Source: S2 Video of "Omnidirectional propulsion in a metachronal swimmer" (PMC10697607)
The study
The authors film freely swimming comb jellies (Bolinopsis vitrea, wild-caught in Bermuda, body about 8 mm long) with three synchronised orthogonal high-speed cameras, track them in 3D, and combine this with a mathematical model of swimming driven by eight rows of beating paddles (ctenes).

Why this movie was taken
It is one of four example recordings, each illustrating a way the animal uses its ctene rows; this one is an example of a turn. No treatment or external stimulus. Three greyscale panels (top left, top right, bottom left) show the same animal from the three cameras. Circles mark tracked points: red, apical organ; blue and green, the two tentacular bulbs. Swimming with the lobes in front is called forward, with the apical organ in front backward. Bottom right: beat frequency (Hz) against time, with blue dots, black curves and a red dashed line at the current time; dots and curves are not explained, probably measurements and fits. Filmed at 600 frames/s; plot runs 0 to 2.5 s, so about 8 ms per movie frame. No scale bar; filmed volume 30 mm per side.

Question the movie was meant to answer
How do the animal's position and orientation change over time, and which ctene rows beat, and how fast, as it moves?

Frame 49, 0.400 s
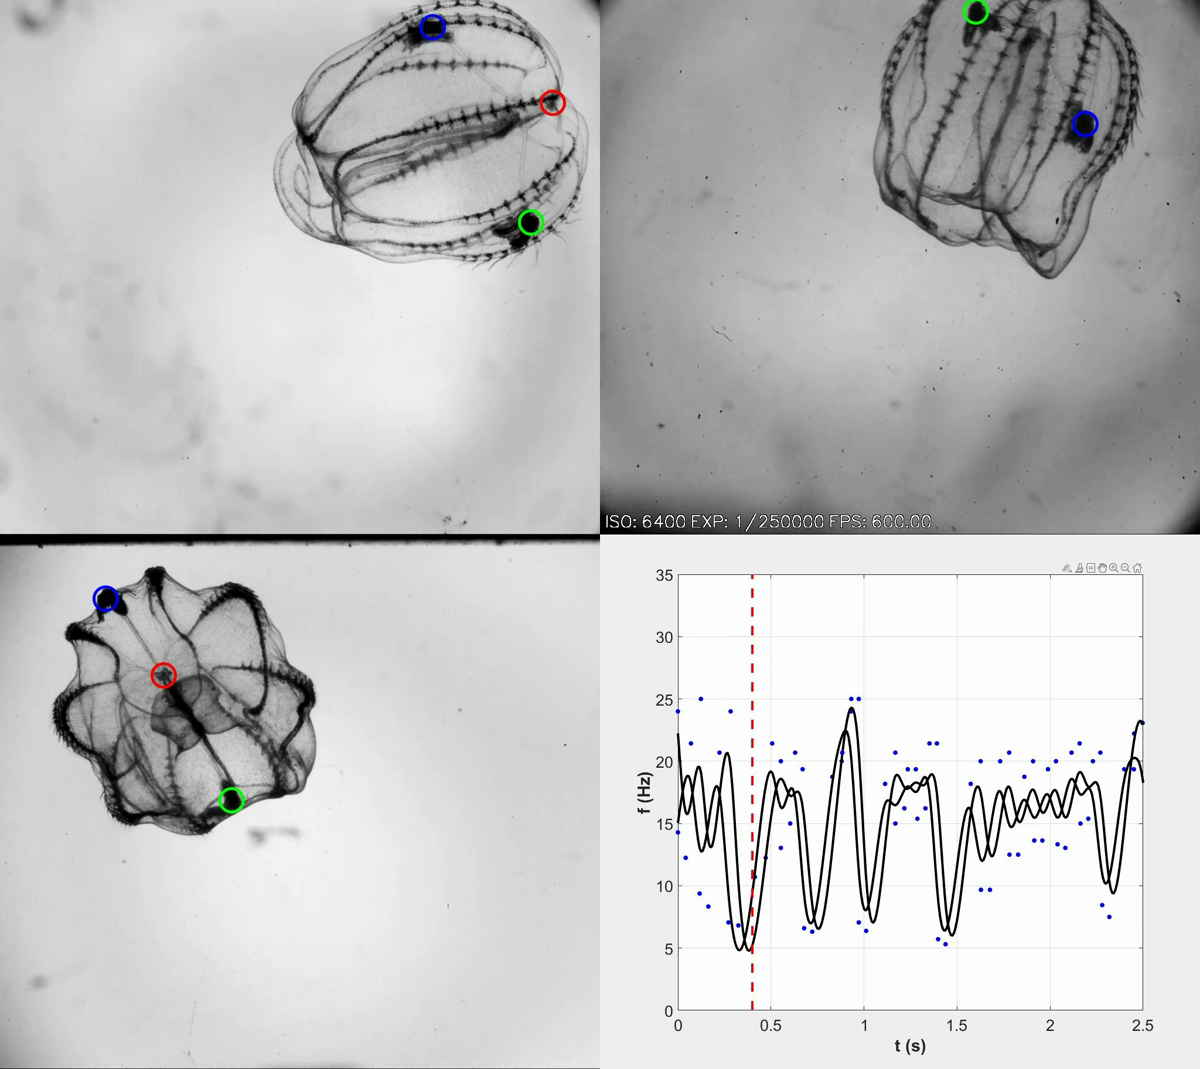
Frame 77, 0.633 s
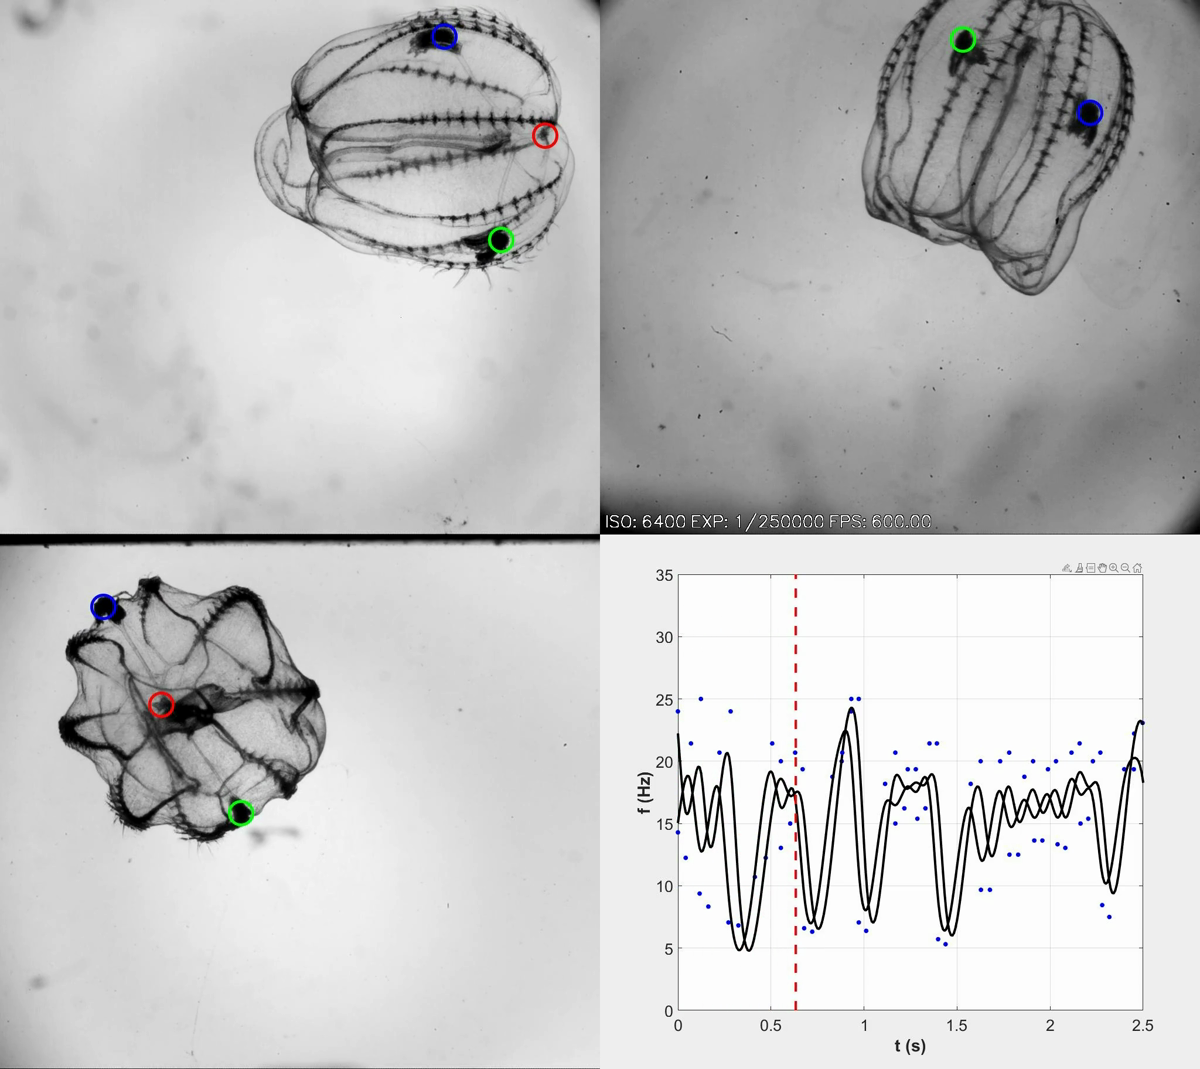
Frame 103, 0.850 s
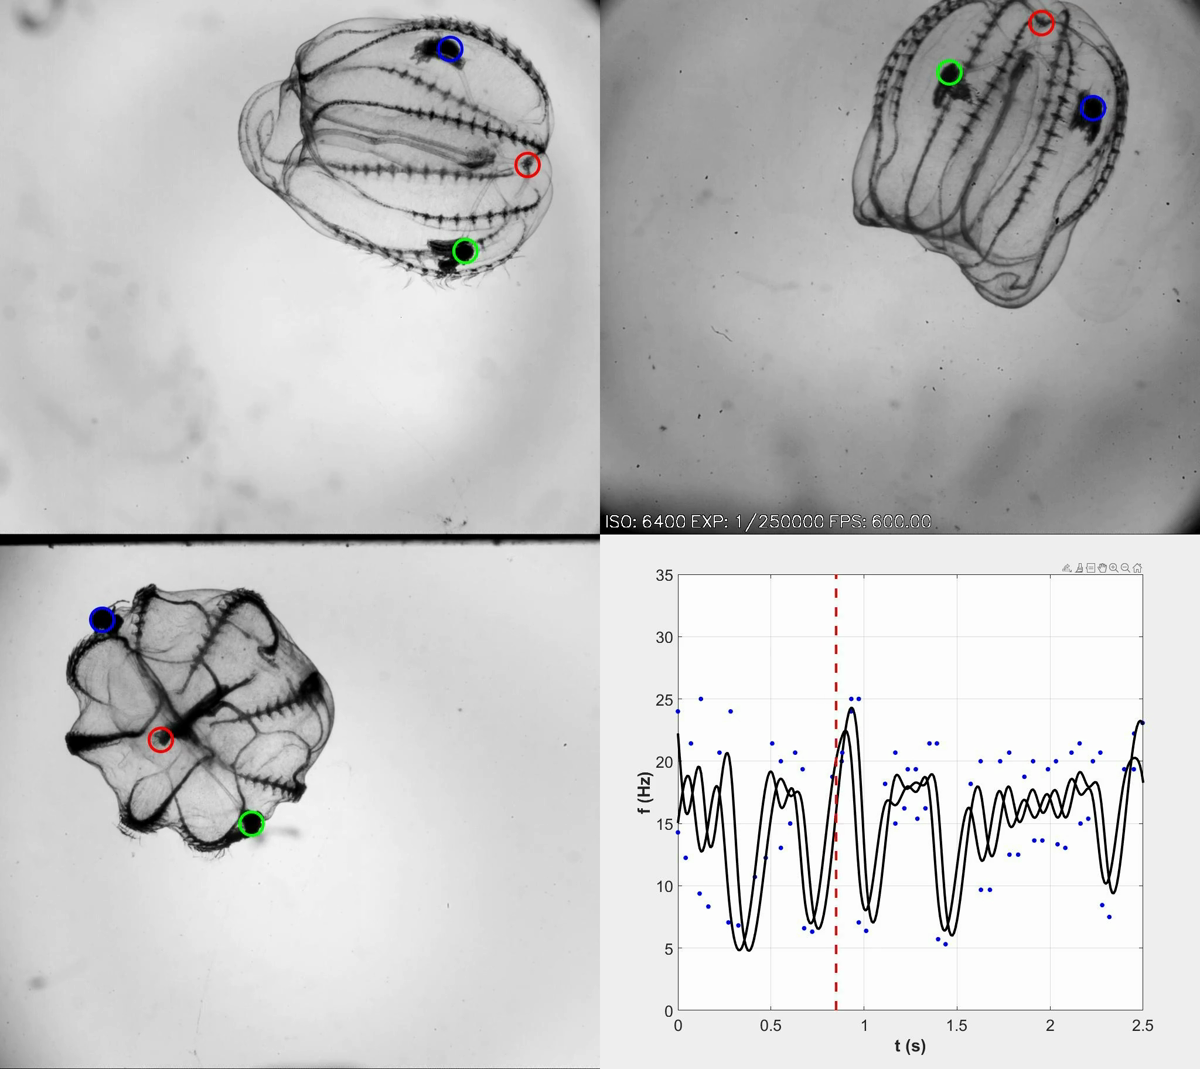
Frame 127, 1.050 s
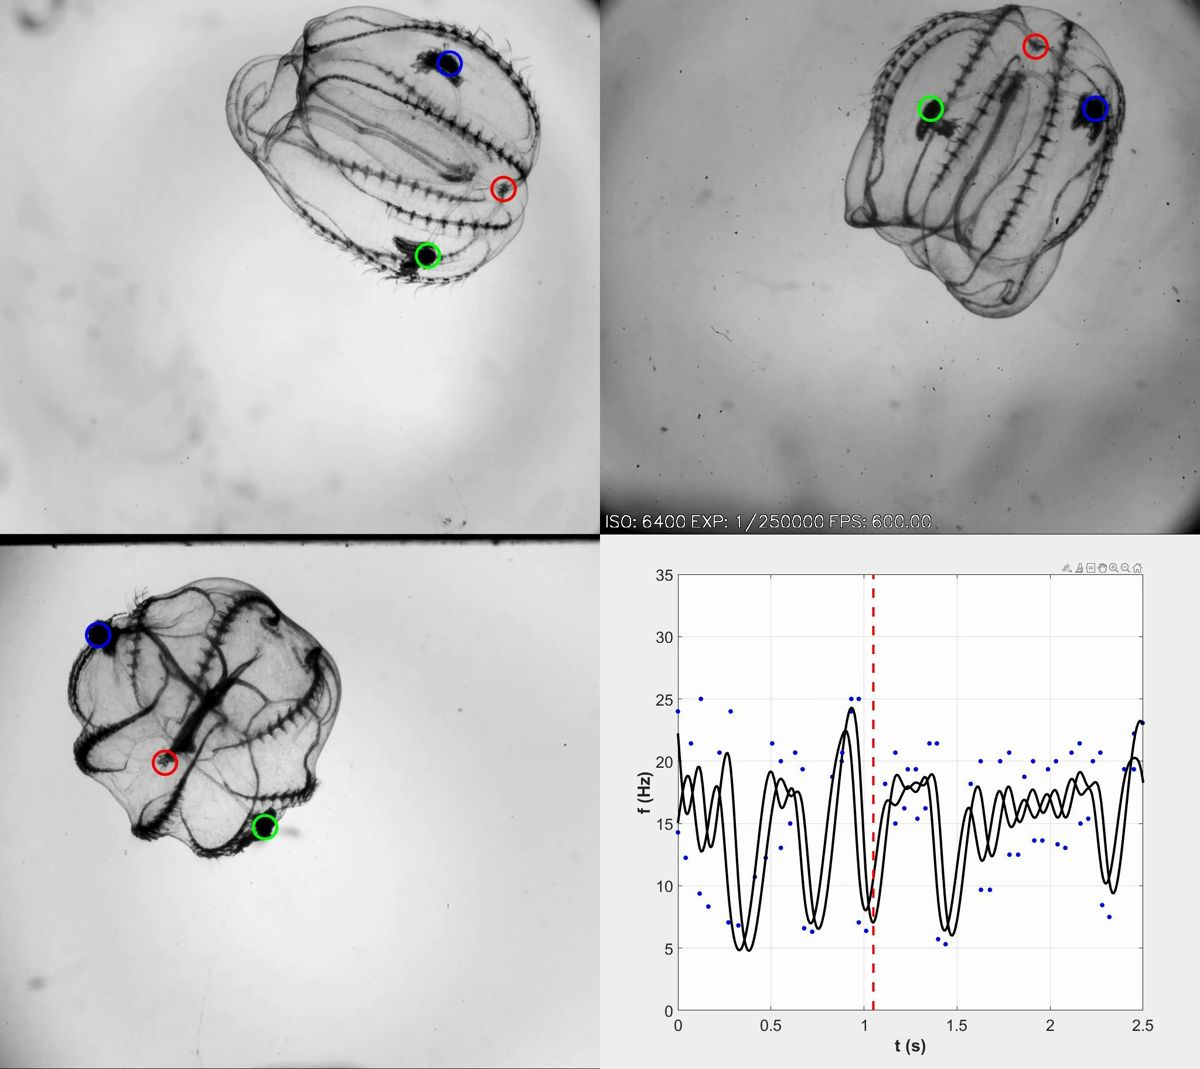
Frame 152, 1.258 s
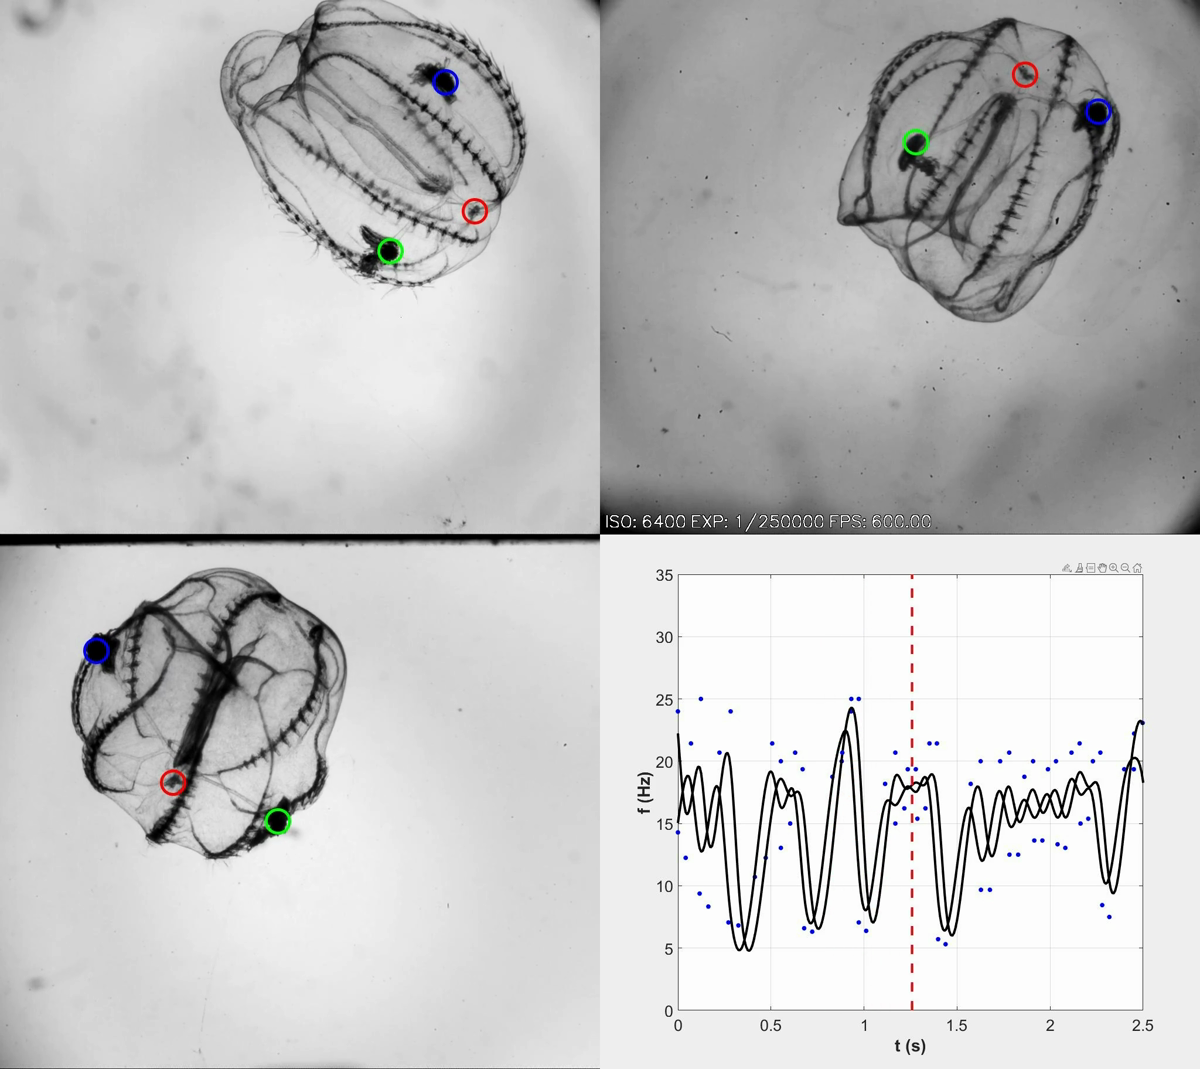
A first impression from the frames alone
Each deep pause of the driving pair coincides with a single stroke wave on rows that otherwise rest. Seen: around 0.3, 0.7, 1.0 and 1.4 s the driving rows make one beat stretched to 0.14-0.19 s. At about the same times, rows elsewhere lift once in an orally running wave and fold again (about 0.29-0.38, 0.62-0.77, 0.95-1.15 and 1.44-1.65 s). The milder fifth lull, near 2.3 s (0.12-0.13 s), has no such wave on the opposite profile row. Known: each quadrant's rows are paced by their own balancer cluster, and in Mnemiopsis larvae a nerve-net neuron contacts balancers of all four quadrants. Inference: one body-wide signal could briefly inhibit an active quadrant and trigger quiet ones, perhaps only when it is strong enough. The link is imperfect: isolated strokes also occurred near 0.1-0.2 s and 1.98-2.06 s without a deep pause.

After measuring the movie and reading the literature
Resting comb rows give occasional single stroke waves
While one comb jelly turns using mainly one pair of comb rows, its supposedly inactive rows send single waves of strokes now and then, five of seven of them starting near a short pause of the driving pair, which is too few and too loose to show that one signal links the two.

What cannot be tested comes first: this is one turn of one animal, no other supplied movie has silent rows beside a pausing pair, and nothing neural is visible. Cause is therefore inference throughout.

The movie shows a Bolinopsis turning mainly with the two comb rows of one quadrant beside the green bulb. I measured how far paddles project beyond the body edge in three views and used motion-corrected difference maps for rows seen face on. The driving pair works in bursts with six long gaps; the last four, near frames 81-100, 117-134, 168-189 and 273-288, are clear. They match isolated 5-8 Hz points in Fig S3.

Seven single waves were scored on other rows. On the opposite profile they form clean diagonal bands at 117-138 and 172-199 and a weaker one from 73. Three corrections to the first reading follow. First, responders differ: the blue-bulb side quadrant near 0.3 s, the opposite quadrant near 0.6 and 1.4 s, two quadrants together near 1.0 s. Second, timing is loose, from nine frames before to four after the driver's gap begins; two of seven waves have no deep pause and one of six pauses has no clear wave. Third, a row beside the blue bulb strokes repeatedly in the first 0.35 s, so it was not resting.

Shifting wave times around the recording gives 5 of 7 onsets near a pause start against 2.8 expected (p=0.053; 0.01 to 0.18 by window). Overlap in frames is above chance (p=0.007, or 0.04-0.05 with small changes of definition), and adding the early strokes leaves p at 0.02-0.07. But after frame 42, where scoring is safest, it is 3 of 5 against 2.0 (p=0.39), and 5 of 6 pauses touched is near the 4.4 expected. The coincidence is suggestive, not established.

The ordinary reading is weak, intermittent activity of quadrants other than the driver. The paper's mode 1 has opposite rows at a lower frequency and four inactive, while its supplement treats only two as active. In this movie all four quadrants stroke at least once. Bursts and inhibitory episodes of comb cilia are known, as are coordinated arrests and re-beats of balancers in Mnemiopsis larvae, the nearest result. A shared signal stays possible, at about one in five to one in four. Scoring all eight rows at 600 frames/s over many mode 1 turns would decide.

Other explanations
(1) A shared coordinating signal arrests the active quadrant and releases quiet ones. For: excess overlap; two-quadrant wave at 117; coordinated balancer arrests and re-beats in Mnemiopsis larvae. Against: lag from -9 to +4 frames, changing quadrants, waves and pauses that occur alone. About 25%. Needed test, not possible here: all eight rows at 600 frames/s over many mode 1 turns, with balancer or nerve-net imaging.
(2) Changing statolith load during the turn slows one balancer and briefly triggers others. For: load-dependent balancer beating is known; the firing quadrant changes during the turn. Against: pauses and waves are short compared with the smooth rotation; orientation to gravity was not measured. About 14%.
(3) Projection, tracking or plotting artefact. Against: waves are visible in raw frames, several in two or three views, and the pauses are in the pixels. Under 3%.

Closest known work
PMC12912722 (opened by keyword) is nearest: in live Mnemiopsis larvae under the microscope, balancer arrests are synchronised within quadrant pairs Q1-Q2 and Q3-Q4, re-beat across all four, and one nerve-net neuron contacts all four balancers. Same: coordinated stopping and restarting between quadrants. Differs: balancer cilia rather than comb rows, larvae rather than a free-swimming Bolinopsis, and synchrony rather than one quadrant pausing as another fires. Left as new: seven single waves on non-driving comb rows in one mode 1 turn, with a suggestive timing.
PMC10272528 (opened by keyword): comb cilia show bursts and inhibitory episodes, abolished by high magnesium, in Pleurobrachia; Bolinopsis infundibulum more regular. Differs: semi-intact preparations, no quadrant comparison in the passages read.
PMC10697607 (source, opened): quadrant control and low f_in on opposite rows; single waves not described.
PMC7617566 (abstract only): syncytial nerve net, background.

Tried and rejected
Automatic peak detection for all driver beats (early frames clipped, peaks missed). A residual trace for the row beside the blue bulb, too noisy to count strokes; raw close-ups used instead. Whole-panel frame differences, uninformative. The expectation that early repeated strokes would abolish the coincidence: they did not. The claim of one responding set of rows: different quadrants fire. Stroke scoring in other movies, dropped for lack of a silent quadrant. One script failed on a missing module.

